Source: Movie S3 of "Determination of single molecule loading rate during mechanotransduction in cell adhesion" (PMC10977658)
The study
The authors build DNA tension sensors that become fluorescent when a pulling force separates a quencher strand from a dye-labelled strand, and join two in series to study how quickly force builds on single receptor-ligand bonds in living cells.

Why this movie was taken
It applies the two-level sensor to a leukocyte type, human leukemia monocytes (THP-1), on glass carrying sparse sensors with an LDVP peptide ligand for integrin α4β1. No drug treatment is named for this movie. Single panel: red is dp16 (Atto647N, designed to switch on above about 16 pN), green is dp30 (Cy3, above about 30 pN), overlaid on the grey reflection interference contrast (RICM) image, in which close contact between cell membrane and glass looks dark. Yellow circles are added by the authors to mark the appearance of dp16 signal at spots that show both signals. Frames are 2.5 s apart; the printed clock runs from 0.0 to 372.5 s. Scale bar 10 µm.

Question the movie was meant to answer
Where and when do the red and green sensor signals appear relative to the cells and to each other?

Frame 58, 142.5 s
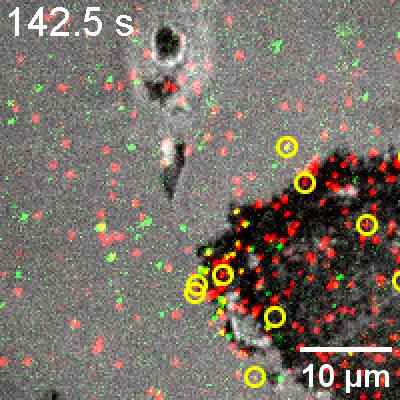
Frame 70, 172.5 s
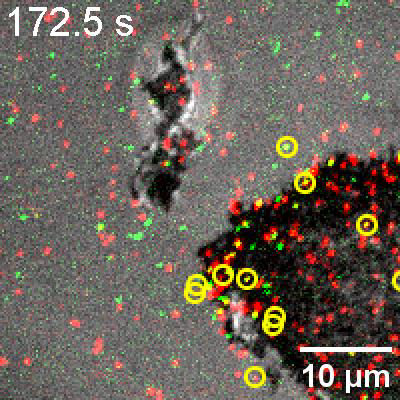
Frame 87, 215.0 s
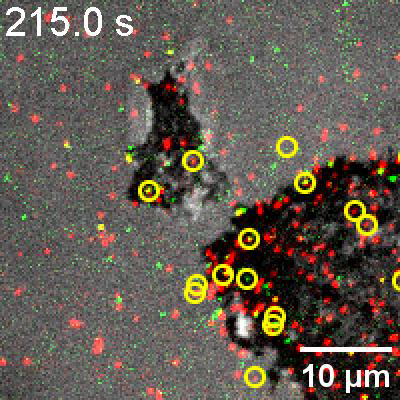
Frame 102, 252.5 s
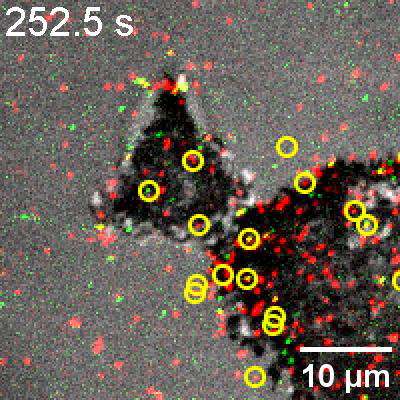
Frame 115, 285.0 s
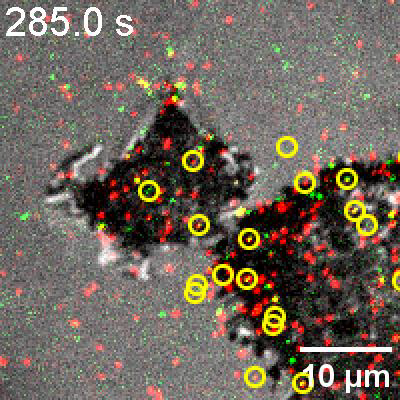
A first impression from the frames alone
A thin raised filament at the rear shortens into the tail tip just before dual tension signals brighten there. Frames: from about 170 s a thin pale streak extends several µm from the rear beyond the close contact. It is shorter by 200-222.5 s, a small bright loop at 232.5 s, and a bright stub at 242.5 s. By 252.5-255 s dp16 spots crowd at that point and a bright dual signal sits beside the stub. The notes describe the tail but not this filament. Inference: a retraction fibre or uropod-like projection may be reeled in and pass its load to a few α4β1 bonds at its base, a specific source for rear pulling above about 30 pN. Overlay of a bright RICM stub with dp16 could mimic a dual signal, so the separate channels are needed.

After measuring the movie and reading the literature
Tail strand shortens as tail force sensors light
In one landing monocyte a thin strand behind the tail is drawn in just as high-force sensors light near its base, but the tail also lights without an attached strand, and one cell cannot show whether the strand, the peeling tail or something else supplies the pull.

No test of cause can be run on this movie: there is one strand in one cell, no membrane label and no perturbation. Movie S2 offered no comparable tail in the frames viewed. The direct test of my own favoured reading gave only weak support.

What is seen. A pale strand extends from the rear of the landing monocyte from about frame 70 and fades. At its place a stub is then drawn in, from 4.9 µm at frame 93 to 1.5 µm at frame 105. dp16 jumps at the tail apex at frame 96 and on the right at frame 98; dp30 follows at frame 99 beside the stub base. The dp30 signal survives grey subtraction and outlasts the stub, so the first reader's overlay worry is answered. The lit spot stays near its place while the stub moves.

What speaks for the strand. Of five strong dp30 onsets on the rear edge in frames 91-105, three lie within 0.9 µm of the strand base, which makes up 16% of that edge (p = 0.035, chosen after seeing the data). What speaks against it: two of five are at the left corner, where dp16 had risen from frames 84-88; three more rear-edge onsets come after frame 105; only one occurs in frames 61-90 while the streak was there. A strand shortening from its far end also looks released, and a free end carries no tension, though a hidden anchor cannot be excluded.

What speaks for a giving-way rear. Onsets come at successive tail positions as the cell withdraws, and the contact narrows over about frames 97-101. Against it: strong dp30 onsets per area and time around this cell are 0.118 at retreating edge, 0.089 at stable edge and 0.042 at advancing edge, and at a stricter threshold stable edge exceeds retreating edge. The right edge barely moves when it lights, and the apex dp16 jump slightly precedes the narrowing.

I put rear withdrawal at about 50%, strand loading at 20%, sudden load transfer at 15% and a shared cause at 10%. The paper pools delays and counts without cell regions, and the passages read do not mention the tail. The nearest opened account is a review describing high integrin tension at the keratocyte rear margin. What remains is one monocyte α4β1 example with a strand beside it, whose role is open.

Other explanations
1) Strand passes load to bonds at its base, about 20%. For: 3 of 5 rear-edge onsets near the base in f91-105, p = 0.035 post hoc, during the fastest shortening. Against: 2 of 5 are at the left corner; 3 rear-edge onsets follow in f106-139, when the strand is at most a remnant, and the rate then (0.222 per µm2.min) is not clearly below that in the strand window (0.424; 5 against 3 events); only 1 onset in f61-90 while the streak was present; apex dp16 rises first. A strand shortening from its far end looks released, and a free end carries no tension (inference; a hidden anchor is not excluded). 2) Sudden release of strand tip or left corner shifts load to remaining bonds, about 15%. Tether rupture does this in rolling neutrophils. For: dp16 jumps in single frames (f96, f98). Against: order of release and signal not resolved at 2.5 s. 3) Common cause, for example whole-cell contraction or spreading, about 10%: not tested. 4) Dye gathered or dragged, about 4%: the first spot stays near x 180-185, y 84-88 for most of f99-119 while the stub moves, but overlapping spots are unresolved. 5) White RICM stub mimicking a dual signal, about 1%: rejected.

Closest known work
Nearest opened: PMC7763046 (review, passages), citing Zhao et al. 2018 iScience: keratocytes generate integrin tension above 54 pN at the rear margin, which detaches integrins and helps rear retraction. Same: high single-bond tension at a withdrawing rear. Differs: keratocyte, no strand. The iScience original was not found and not opened. PMC8230032 (opened, passages): neutrophil tethers bear load and rupture shifts load to other tethers; differs: selectin rolling under flow, no bond sensor. PMC11345772 (opened, passages): events above 47 pN mostly at the cell periphery; differs: no rear strand. PMC5062559 (opened, passages): LFA-1 tension in migrating T cells; differs: intramolecular FRET. PMC11950791 (opened, passages): nothing on rear strands. PMC3808352: title and abstract opening only. Left as new: one α4β1 example in a landing monocyte, with a strand shortening beside it; the strand's role is unproven.

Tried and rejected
RICM stub counted as dual signal: rejected. Field-wide jump at f96-98: mean red outside the tail box varies 2118-2164 (x100) over f95-98 while the tail box goes 1604 to 1981. Spots moving with the strand: not seen. Claim that lit spots simply track the peeling edge: narrowed after the edge-class rates. Claim that corner release coincides exactly with the dp16 burst: narrowed after single-frame contact widths, which are noisy. Failed print of dp30 step in a check, replaced in a check. Global edge enrichment not used: 361 of 1040 low-threshold dp30 events are off-cell. The spread cell's left side gives 73 strong dp30 onsets at f5-60, but it is a spreading edge, so it shows only that a strand is not required.

